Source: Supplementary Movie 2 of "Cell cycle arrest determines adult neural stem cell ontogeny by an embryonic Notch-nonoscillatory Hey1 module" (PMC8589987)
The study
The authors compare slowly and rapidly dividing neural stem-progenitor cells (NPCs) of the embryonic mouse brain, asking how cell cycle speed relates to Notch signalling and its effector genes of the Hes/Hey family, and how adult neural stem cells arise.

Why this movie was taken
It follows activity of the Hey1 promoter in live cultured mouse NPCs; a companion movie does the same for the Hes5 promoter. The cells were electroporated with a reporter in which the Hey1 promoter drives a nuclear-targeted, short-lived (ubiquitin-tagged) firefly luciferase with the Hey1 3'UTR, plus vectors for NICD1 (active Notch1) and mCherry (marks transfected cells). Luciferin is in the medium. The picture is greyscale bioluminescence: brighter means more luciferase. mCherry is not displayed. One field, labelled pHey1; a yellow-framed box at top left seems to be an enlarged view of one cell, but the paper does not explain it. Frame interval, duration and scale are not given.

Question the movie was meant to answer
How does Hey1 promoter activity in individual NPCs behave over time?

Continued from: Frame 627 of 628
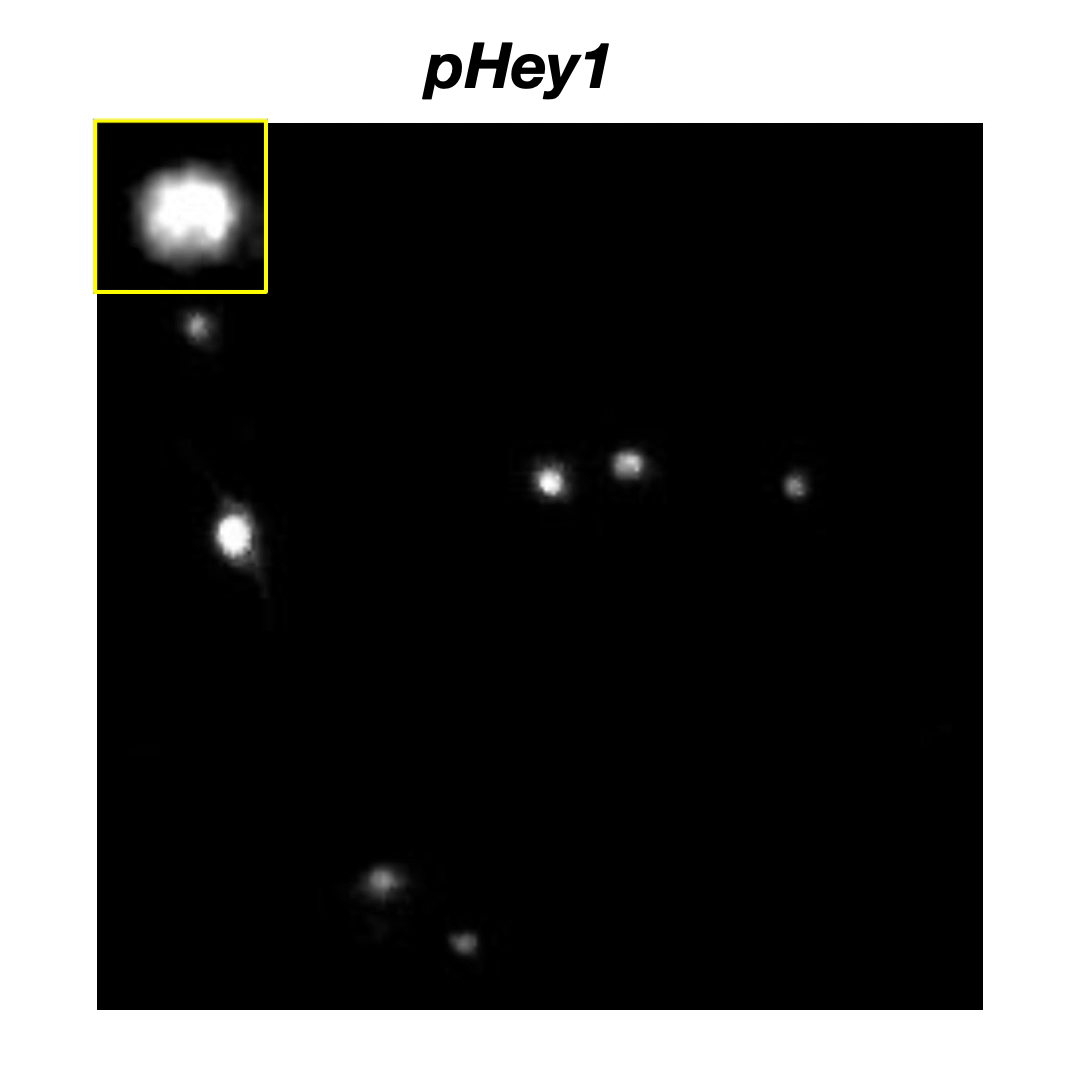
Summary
Notch's intracellular domain normally joins RBPJ to activate Hes/Hey genes, which hold back neuronal differentiation. Transfected NICD1 supplies this signal without a ligand, and short-lived luciferase reports recent Hey1 promoter output. The frame interval is unknown, so times are frame numbers.

The progenitors start at unequal levels (frame 1), and none is clearly seen to switch Hey1 on or off for good. The brightest stays strong but drifts, easing to frame 85 and peaking again near 443, while its soma shuttles along a bipolar axis. The second-brightest loses about two-fifths of its light between frames 159 and 299 and partly recovers by 345. The inset cell, the nearer neighbour of the second-brightest, dips near frames 299 and 511 and is highest near 585; many other changes in its bright core are reshaping with level total light. The outermost cell more than doubles its light while moving inward (299–345), dims from about 389 to 567, then partly recovers. A faint cell joins the lower-left cell by frame 205, brightens several-fold, and fades after they separate.

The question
Hey1 promoter activity looks sustained in individual progenitors, with slow, irregular and mostly unsynchronised drifts and no full on–off cycles. The inset cell, unclipped in the field view, keeps its smoothed total light within about a fifth to a quarter of its mean. The companion Hes5 movie shows what oscillation looks like: its inset cell swings repeatedly about every 26 frames, with eleven large swings in 437 frames. The same analysis finds no such swings in the Hey1 inset cell, and about a fifth of the short-term variation. If both movies share a frame interval, many Hes5-like cycles would have fitted here and been seen. HES5 protein in spinal cord progenitors has a mean period of about 3.3 hours when it oscillates [PMC6597611].

Limits remain: the interval is not stated, the two brightest cells are clipped, focus affects brightness, and each inset shows one chosen cell. Constant NICD1 may sustain Hey1 more than natural signalling would, but the Hes5 cell oscillates with the same NICD1, so constant drive alone does not abolish oscillation.

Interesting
First, the brightest progenitor's soma shuttles along lasting processes while Hey1 output stays high. This could be nucleokinesis, perhaps related to interkinetic nuclear migration, in which progenitor nuclei move with the cell cycle [PMC4309187]. I am fairly sure of the movement, but not its mechanism or cell-cycle link. Nuclear and centrosome labels with a FUCCI cell-cycle reporter, plus dynein or myosin inhibition, would test it.

Second, Hey1 signal may depend on neighbours. The newcomer gains roughly four- to fivefold beside its partner (205–229), then declines to near its earlier level by about frame 345, and the outermost cell is usually brightest when closest to its neighbour (correlation about −0.87 between light and distance). Ligand from the neighbour could add to NICD1. Confidence is low: position, focus and the display's dark cut-off could contribute, the trend fails between frames 160 and 300, and the newcomer's later return to its partner brings little gain. Gamma-secretase inhibition, omission of NICD1 and focus-corrected imaging would test it.

Third, I saw no clear division in the lit cells. Non-oscillatory Hey1 has been proposed to help maintain neural stem cell quiescence (reviewed in PMC12546922), so slow cycling is possible, but the duration is unknown and only a few cells are visible. FUCCI and EdU, with and without NICD1 or Hey1 knockdown, would test it.

